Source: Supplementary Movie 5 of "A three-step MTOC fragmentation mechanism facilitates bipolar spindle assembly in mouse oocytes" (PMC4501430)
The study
Mouse oocytes lack canonical centriole-containing centrosomes; their spindle microtubules are nucleated by multiple acentriolar microtubule-organizing centres (MTOCs). The authors use quantitative live confocal imaging, inhibitors and dominant-negative proteins to ask how a meiotic spindle is built from these MTOCs.

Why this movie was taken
It is part of the test of what the kinase PLK1 does in spindle assembly. Two live oocytes are shown side by side: left, control (DMSO, the solvent); right, treated with BI 2536, a small-molecule PLK1 inhibitor (250 nM). Both express KIF11-mEGFP (green), a tagged kinesin motor used as a reporter for spindle poles, and mCherry-MAP4 (magenta), which marks microtubules. Chromosomes and MTOCs are not labelled. Each frame is a projection of 7 confocal sections, 4 µm apart, about 10 min between frames. The clock shows h:min from nuclear envelope breakdown, from -00:10 to 05:10. No scale bar is visible in the frames supplied.

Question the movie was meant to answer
Does inhibiting PLK1 change how the spindle and its poles form, in shape or timing, compared with the control?

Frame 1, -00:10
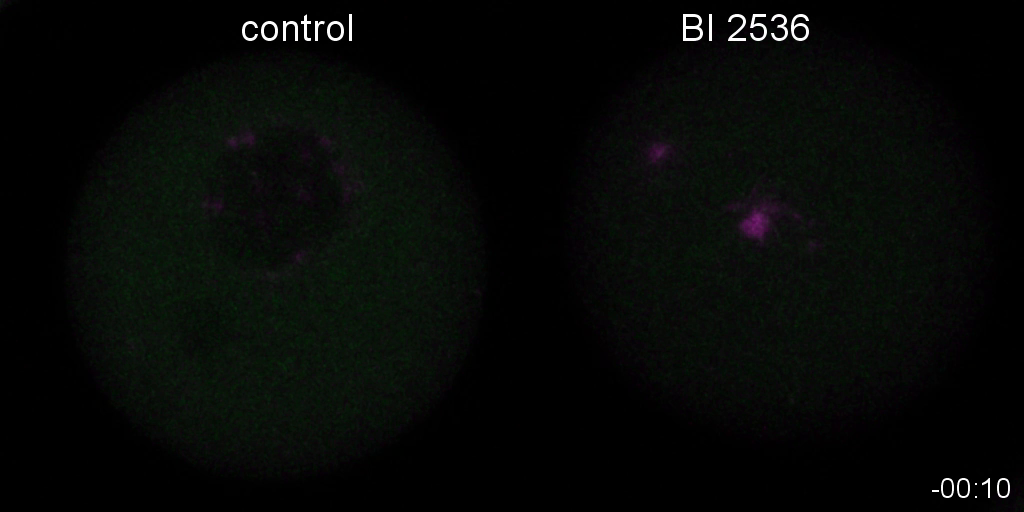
These are fully grown mouse oocytes about to leave prophase arrest and enter meiosis I. With no centrioles, each relies on acentriolar MTOCs, clusters of pericentriolar-type material that nucleate microtubules. Once the nuclear envelope breaks down, these microtubules normally gather around the chromosomes, motors such as KIF11 slide antiparallel microtubules apart, and the many MTOCs are sorted into two poles. In mitotic cells, PLK1 drives centrosome maturation and microtubule nucleation; BI 2536 tests whether acentriolar MTOCs need it too.

Ten minutes before breakdown, the control nucleus is still intact enough to exclude both reporters, leaving a round, dark territory. Small MAP4-marked microtubule foci dot its rim, so nucleation is already spread among several sites around the nucleus. In the inhibited oocyte, microtubules are concentrated in one large central mass with short arms and a few small satellites, plus a separate aster nearer the cortex. That would fit MTOC material that has not been dispersed without PLK1 activity, but MTOCs are unlabelled and this is one cell per condition. Its nucleus is not distinct, perhaps because the projected sections miss its middle. KIF11 is diffuse through both cytoplasms, so neither oocyte has poles yet.

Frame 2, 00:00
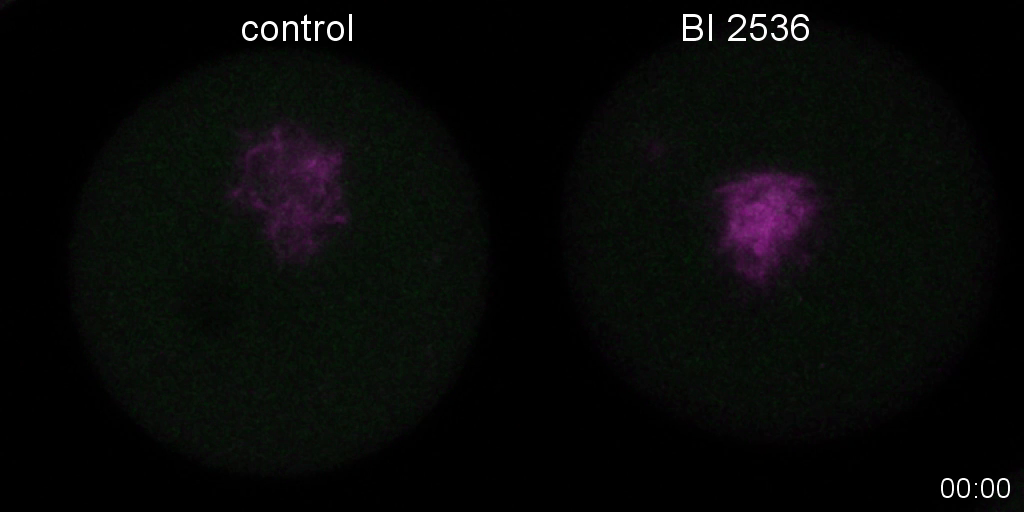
Nuclear envelope breakdown has opened the nuclear territory to microtubules in both oocytes, and within about 10 minutes MAP4-marked polymer has gone from small foci to a broad mass. Breakdown lets tubulin and assembly factors reach the chromosomes, where Ran-GTP forms a gradient. How much that gradient contributes is uncertain, since altering it does not block meiosis I spindle assembly in mouse oocytes (PMC2556383), so MTOCs and rising CDK1 activity probably do much of the work.

In the control, the formerly dark nucleus is now filled by a loose meshwork, with brighter knots still around its edge, as expected if several separate MTOCs are feeding in microtubules. In the inhibited oocyte, the compact mass has expanded into a denser, wedge-shaped array with fewer distinct foci. PLK1 inhibition therefore has not blocked early microtubule assembly, although brightness cannot be compared strictly between cells with differing reporter expression. Its aster near the cortex has faded, through disassembly or drift out of the sections. KIF11 is still mostly cytoplasmic, with a faint excess along both arrays and no focus, so neither oocyte has poles.

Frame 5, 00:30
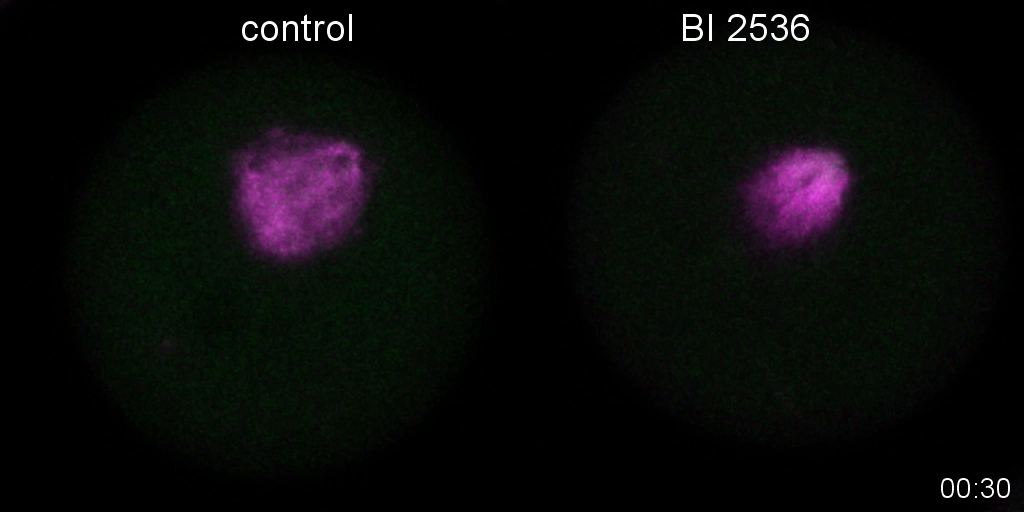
Both oocytes are packing microtubules into a dense ball, the usual early stage before a bipolar axis forms, but the two balls differ in growth and organisation. In the control, total MAP4 signal roughly triples from 00:00 to 00:30 as the loose meshwork fills in to a broad, angular mass. Thicker bundles run to one corner from 00:10, and several corners remain, as if multiple MTOCs still pull the array outward. KIF11 loads onto this array along its whole extent, with no dominant end. A faint separate microtubule focus also appears deep in the cytoplasm, possibly an outlying MTOC.

Without PLK1 activity, the array gains only about half again as much MAP4 and does not widen: the wedge rounds into a smaller, smoother body without distinct corners. Smaller microtubule balls are known from other PLK1-inhibited mouse oocytes (PMC4319955). By 00:30 it is also polarised, with its densest polymer and a clear KIF11 excess along the same edge. That would fit MTOC material clustered on one side, with motors gathering there, though a tilted array could look similar. KIF11 still shades off gradually rather than forming a sharp cap, and neither oocyte is bipolar.

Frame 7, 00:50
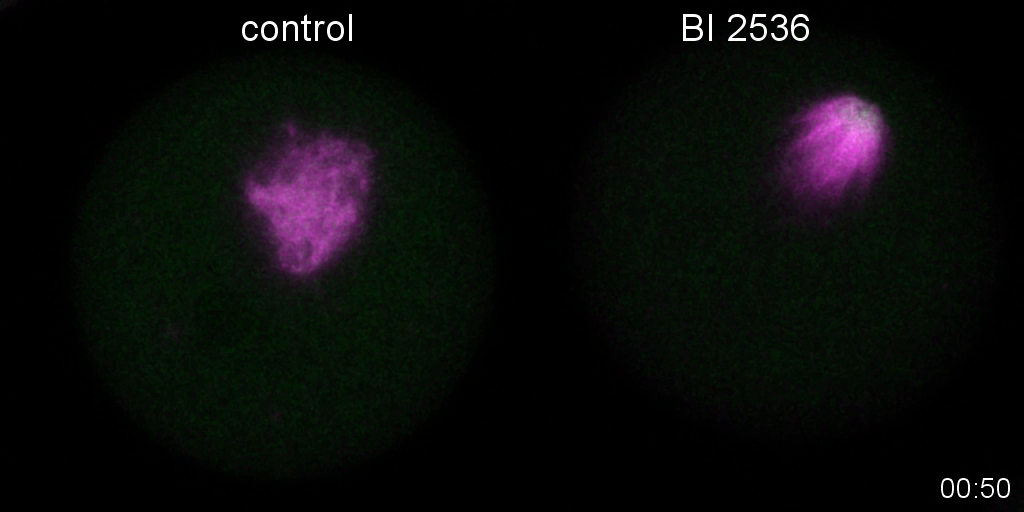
The PLK1-inhibited oocyte is now organising its microtubules around a single pole. From 00:30 to 00:50, the one-sided KIF11 enrichment becomes a clear cap, and MAP4-marked bundles fan away from it, fraying out on the far side. This strengthens the reading that the lopsided array is one-sided. The microtubule minus ends are probably gathered at the cap, around MTOCs that were never dispersed, with KIF11 collecting there by minus-end-directed transport or TPX2 binding, as described in other spindles. No opposite KIF11 cap is visible, although one could lie outside the projected depth. The whole array also moves toward the cortex, cap leading, by about a third of the oocyte's radius in 20 minutes; what drives this is unclear.

The control is slower to polarise. Its array stays a multi-cornered meshwork whose corners sharpen into short points. KIF11 is bound throughout this meshwork, most over its middle and not at the points, so the motor is in place to slide microtubules but has no dominant pole to collect at. That is consistent with several MTOCs still competing before being sorted. PLK1 inhibition thus appears to let a pole-like focus form early, but not a matching second one.

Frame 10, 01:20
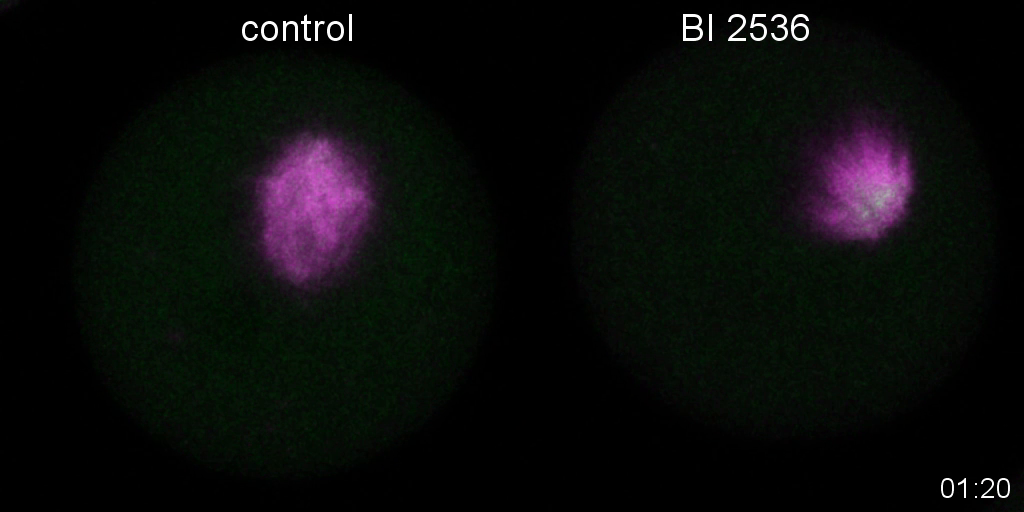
The control oocyte is drawing its microtubule points in without yet settling on an axis. The points that jutted out at 00:50 are taken up one after another, the side one last, after 01:10. The array stretches to about 1.4 times its width at 01:10 but falls back to about 1.2 by 01:20, leaving a blunt ovoid with shallow corners. This fits KIF11 sliding antiparallel microtubules while scattered MTOCs are still being grouped, with turning of the array as another contributor. KIF11 remains spread along the microtubules, at most slightly stronger toward one end, and neither end shows a convincing cap.

Without PLK1 activity, the array keeps one KIF11-rich domain and gains no second. MAP4-marked bundles still splay from it and fray at their far ends, while total MAP4 signal stays flat over the half hour. Net microtubule growth has therefore levelled off with the array still one-sided. The whole fan swings by roughly a right angle, mostly by 01:10, and the KIF11 domain ends up partly face-on. The pole is therefore probably not anchored to the cortex, although the oocyte itself may have rolled. Because the cap no longer leads toward the cortex, the earlier approach need not have been pole-driven.

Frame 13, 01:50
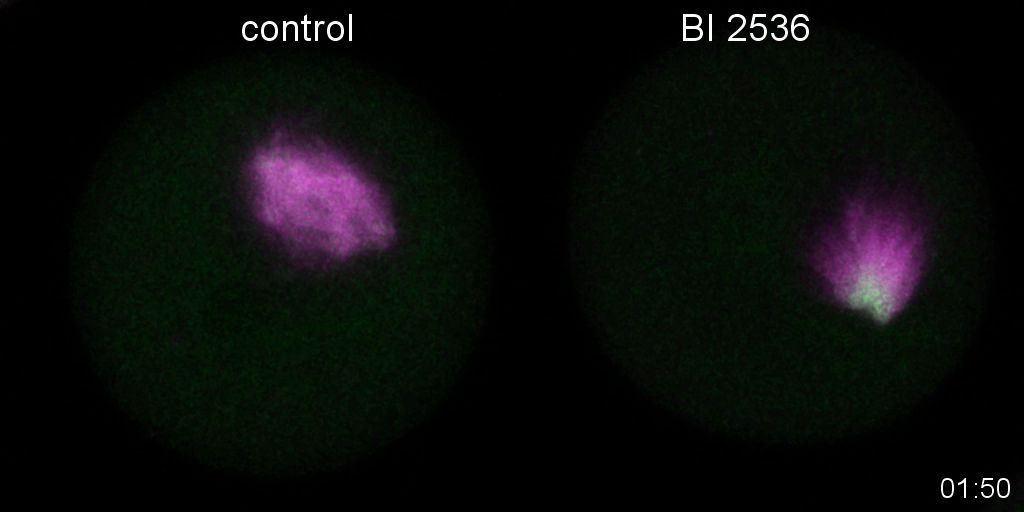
The control oocyte has not fixed its spindle axis until now. One flank pushes out a microtubule point again at 01:30, and it lengthens by 01:40. By 01:50 the array is stretched along a new, oblique axis with broad, ragged ends, while its total MAP4 signal has hardly changed, so existing microtubules are being rearranged more than added. Scattered MTOCs are probably still being regrouped under KIF11-driven sliding, though tilting could contribute. KIF11 gives at most a faint hint at the ends.

In the PLK1-inhibited oocyte, the one pole becomes tighter: KIF11 at the pole nearly doubles in brightness, concentrating into a slightly notched tip where the MAP4-marked bundles converge, while their opposite ends still fade out without a second cap. Some of this sharpening comes from the fan turning side-on. The whole array also travels pole-first, roughly parallel to the nearby cortex, fastest after 01:40. Motor pulling, pushing by the splayed microtubules or rolling of the oocyte could explain this. KIF11 can therefore accumulate at a pole without PLK1 activity, but two-sided organisation is still missing.

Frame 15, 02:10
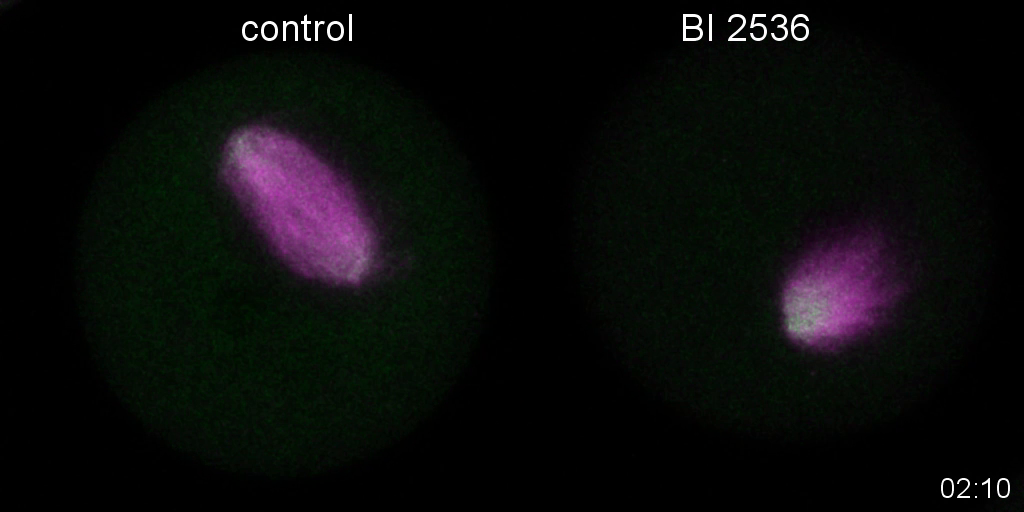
The control oocyte has now become bipolar. Over 20 minutes the oblique axis it adopted at 01:50 holds, turning only slightly, while the array lengthens by about a quarter into a smooth-sided barrel with its bundles running end to end. Its width stays the same and its total MAP4 signal rises by about a fifth, so the spindle elongates with net microtubule growth rather than by simply being drawn out. The ragged ends resolve into two blunt poles, and KIF11, only hinted at before, is enriched at both from 02:00 as it thins over the middle. Antiparallel sliding by KIF11 has probably pushed the two ends apart while carrying MTOCs toward them; the broad poles suit several MTOCs grouped together rather than a single centrosome, though only MTOC labelling could show it.

The PLK1-inhibited oocyte keeps its one pole. The fan swings again and moves slightly inward, so its travel is not simply along the cortex. The tip becomes a broader, blunter KIF11 domain, partly perhaps from tilting, and the opposite bundle ends still fade without a cap. With microtubules and KIF11 both present, what seems missing is MTOC material distributed to two sides for KIF11 to separate.

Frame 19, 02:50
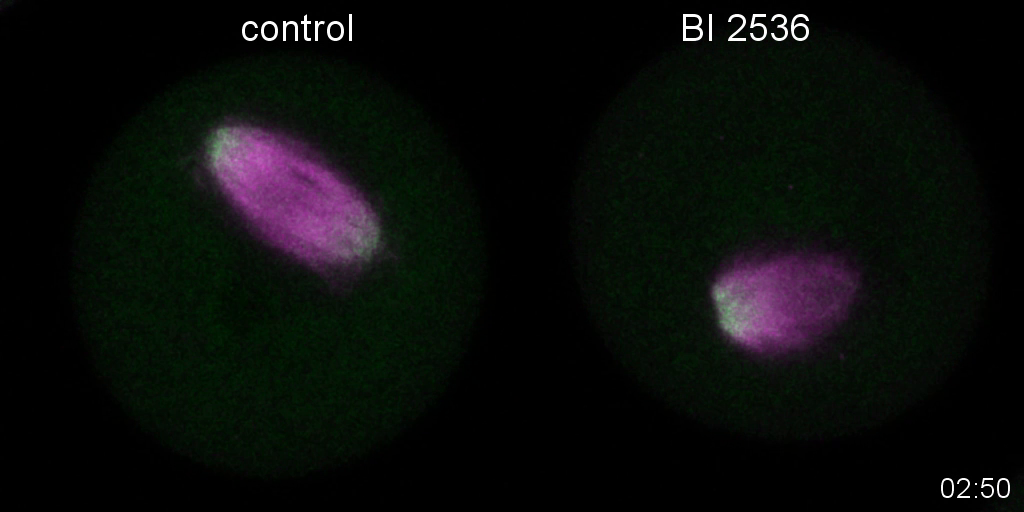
The PLK1-inhibited oocyte is changing from an open fan toward a closed but lopsided spindle. Until 02:40 the MAP4-marked bundles fade out at their far ends; by 02:50 those ends curve together into a tapered, defined edge. Minus-end motors or crosslinkers could be drawing microtubules together there without a strong MTOC, though the array also turns and may simply lie flatter in the sections. KIF11 stays one-sided: its broad domain narrows into a flat, notched band at the original pole, with no opposing cap. The array travels pole-first at a steady pace, so microtubule forces may be moving it, although oocyte rolling remains possible.

The control keeps its bipolar axis with little further lengthening, suggesting that outward sliding is now nearly balanced by inward or resisting forces. KIF11 becomes more clearly concentrated at both broad poles, so the poles mature after bipolarity is established. A dark slit among the central bundles could be chromosomes or merely a gap, since DNA is unlabelled.

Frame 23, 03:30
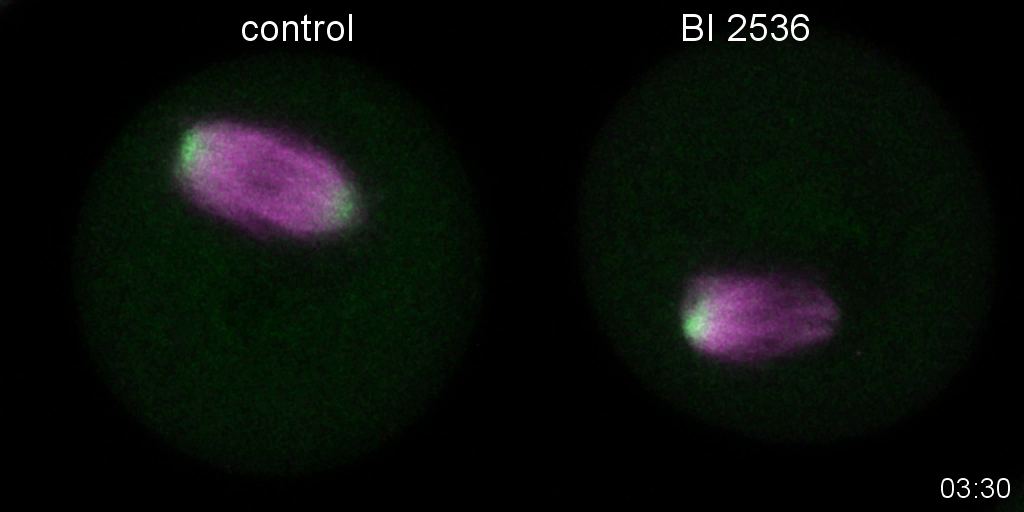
The control oocyte is focusing its poles on a spindle that is otherwise near steady state. KIF11, spread over broad caps at 02:50, concentrates into brighter, somewhat tighter patches at both ends, more strongly at the pole nearer the cortex, while the barrel gains no length. Motors and minus-end proteins are probably gathering MTOCs and microtubule ends together. The spindle also swivels gradually and shifts slightly toward the cortex, too little to call migration. A dim patch now lies at mid-spindle, where aligning chromosomes might sit, but it is less slit-like than before and DNA is unlabelled.

The PLK1-inhibited oocyte also tightens its pole: the KIF11 band shrinks to a compact spot as the array narrows, lengthens slightly and moves closer to the cortex, pole first. So focusing does not require PLK1 activity here. The far end keeps a defined edge throughout: it tapers to a point at 03:10, turns rounder and dimmer at 03:20, and by 03:30 holds separate strands that converge bluntly. The closure begun at 02:50 has therefore lasted, though its shape still changes as bundles shift or tilt. A trace of KIF11 marks those converging strands by 03:30, too weak for a cap, so a second pole has not yet formed.

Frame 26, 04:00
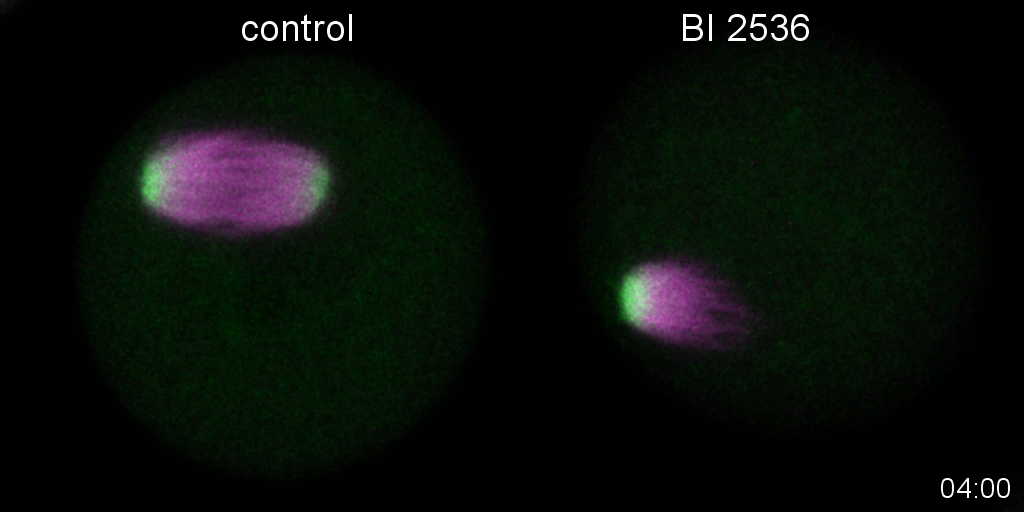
The PLK1-inhibited oocyte keeps one dominant KIF11 pole, but a weak second KIF11 domain is starting opposite it. The far ends of its MAP4-marked bundles close into a rounded taper at 03:40 and stay closed at 03:50. Faint KIF11 there is enriched relative to the sparse microtubules, unlike at 03:10, so motors may be gathering at that end without a strong MTOC. At 04:00 the array looks much shorter and frayed, and about a quarter of its MAP4 signal is gone, yet the oocyte's outline shrinks in the same frame and the main cap stays bright. The far half has most likely tilted or drifted out of the sections, so this is weak evidence for splaying. The array travels pole-first close to the cortex by an unresolved mechanism.

The control holds its bipolar length, consistent with balanced forces, with strong KIF11 at both poles and the brighter cap at the pole nearer the cortex. The spindle swivels and moves along its axis, bringing that pole closer to the cortex; this could be early migration, known to depend on actin, or oocyte rolling.

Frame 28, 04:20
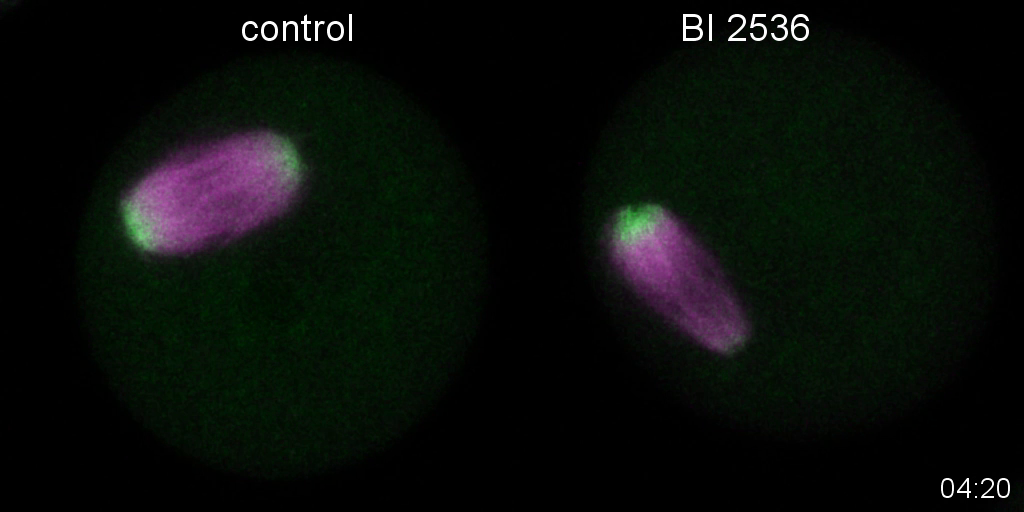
The PLK1-inhibited oocyte now has a closed, two-ended but unequal spindle. The full array is back in view at 04:10 with a rounded far end, and by 04:20 that end is a narrow tip whose KIF11, though still several-fold weaker than the broad, bright cap, now clearly exceeds that at mid-spindle. This is the best evidence yet for a second pole, probably built by motors and crosslinkers with little MTOC material, although MTOCs are unseen. The array spans over nine-tenths of the control spindle's length but only about three-quarters of its width, so antiparallel sliding can probably extend it without PLK1 activity. The regained length and MAP4 signal match those before 04:00, as expected if the far half had only been out of view. The array swivels mainly about its weak end while the KIF11-rich end sweeps along the cortex; oocyte rolling could contribute.

The control keeps KIF11 at two broad poles and roughly constant length, showing no anaphase. Its spindle mainly rotates, with only a slight shift toward the cortex, so migration is still not established.

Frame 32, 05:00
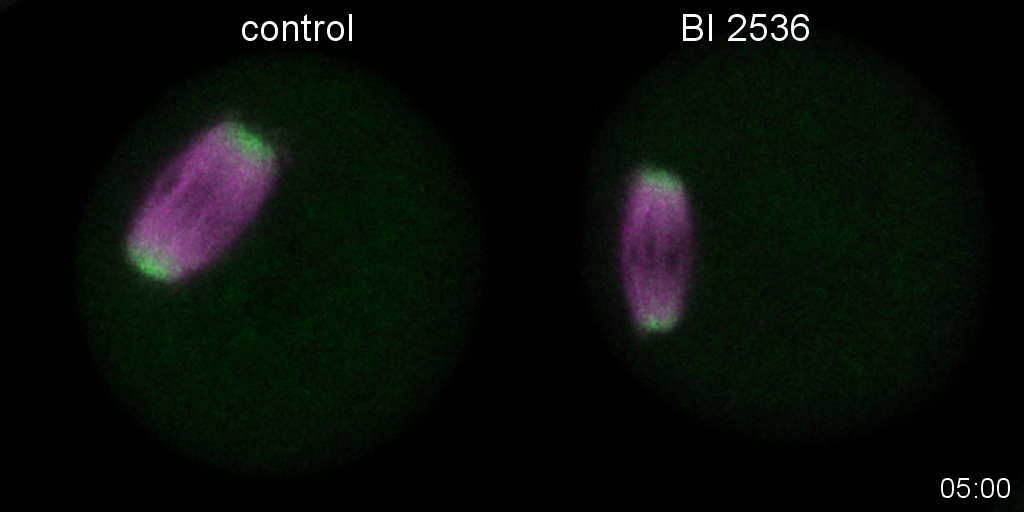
The PLK1-inhibited oocyte is evening out its lopsided spindle into a bipolar one. Over 40 minutes KIF11 nearly doubles at the formerly weak end, while the original cap shrinks and dims by about a third. By 05:00 the taper has become a nearly symmetrical barrel, still narrower than the control's and with the original cap slightly broader. KIF11, and perhaps some MTOC material, may be redistributing along antiparallel microtubules, or the new pole may be recruiting its own KIF11; tilt could exaggerate the change. Dark gaps lined up across mid-spindle from 04:50 may be aligned chromosomes, though DNA is unlabelled. The second pole was therefore greatly delayed, not blocked: clear two-ended KIF11 comes over two hours after the control's. In another study, oocytes at a maximally effective 100 nM dose of the same inhibitor also became bipolar late, at about 3.7 instead of 2.4 hours (PMC4319955), so residual PLK1 activity is probably not needed to explain it. The spindle swivels until it lies parallel to the nearby cortex.

The control keeps two broad KIF11 poles and a roughly constant length while rotating further. Neither oocyte shows anaphase.

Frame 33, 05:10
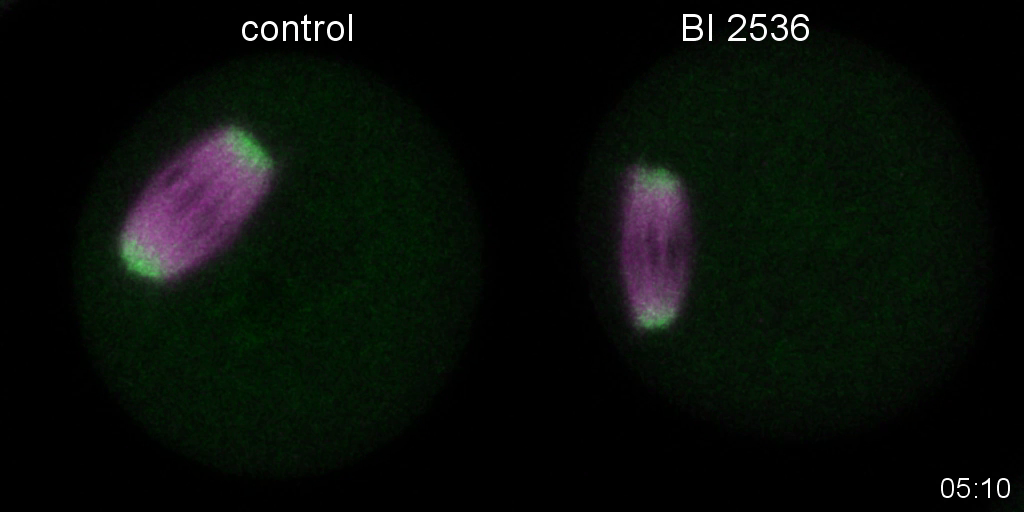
Both oocytes now hold bipolar spindles that change little over the last 10 minutes, which suggests that sliding and opposing forces are close to balanced in each. In the PLK1-inhibited oocyte, KIF11 at the newer pole is now about as strong as at the original one, continuing the evening-out. The gaps between its MAP4-marked bundles persist at mid-spindle. In the control, similar gaps now form a clearer row across the middle, as expected if chromosomes are aligning there, though DNA is unlabelled. The control spindle shifts only slightly toward the cortex.

Neither oocyte enters anaphase, but control mouse oocytes usually need about nine hours. PLK1-inhibited ones are known to arrest in metaphase I with misaligned chromosomes (PMC4319955), so this late bipolar spindle probably would not complete division, though the movie ends too early to show it. In this pair, PLK1 inhibition left microtubule assembly and KIF11 accumulation possible, but it replaced multi-cornered assembly with a one-sided fan, greatly delayed the second pole and left a narrower spindle with about half the control's MAP4 signal. Poor dispersal of MTOC material remains the likeliest explanation, untested here without an MTOC marker.

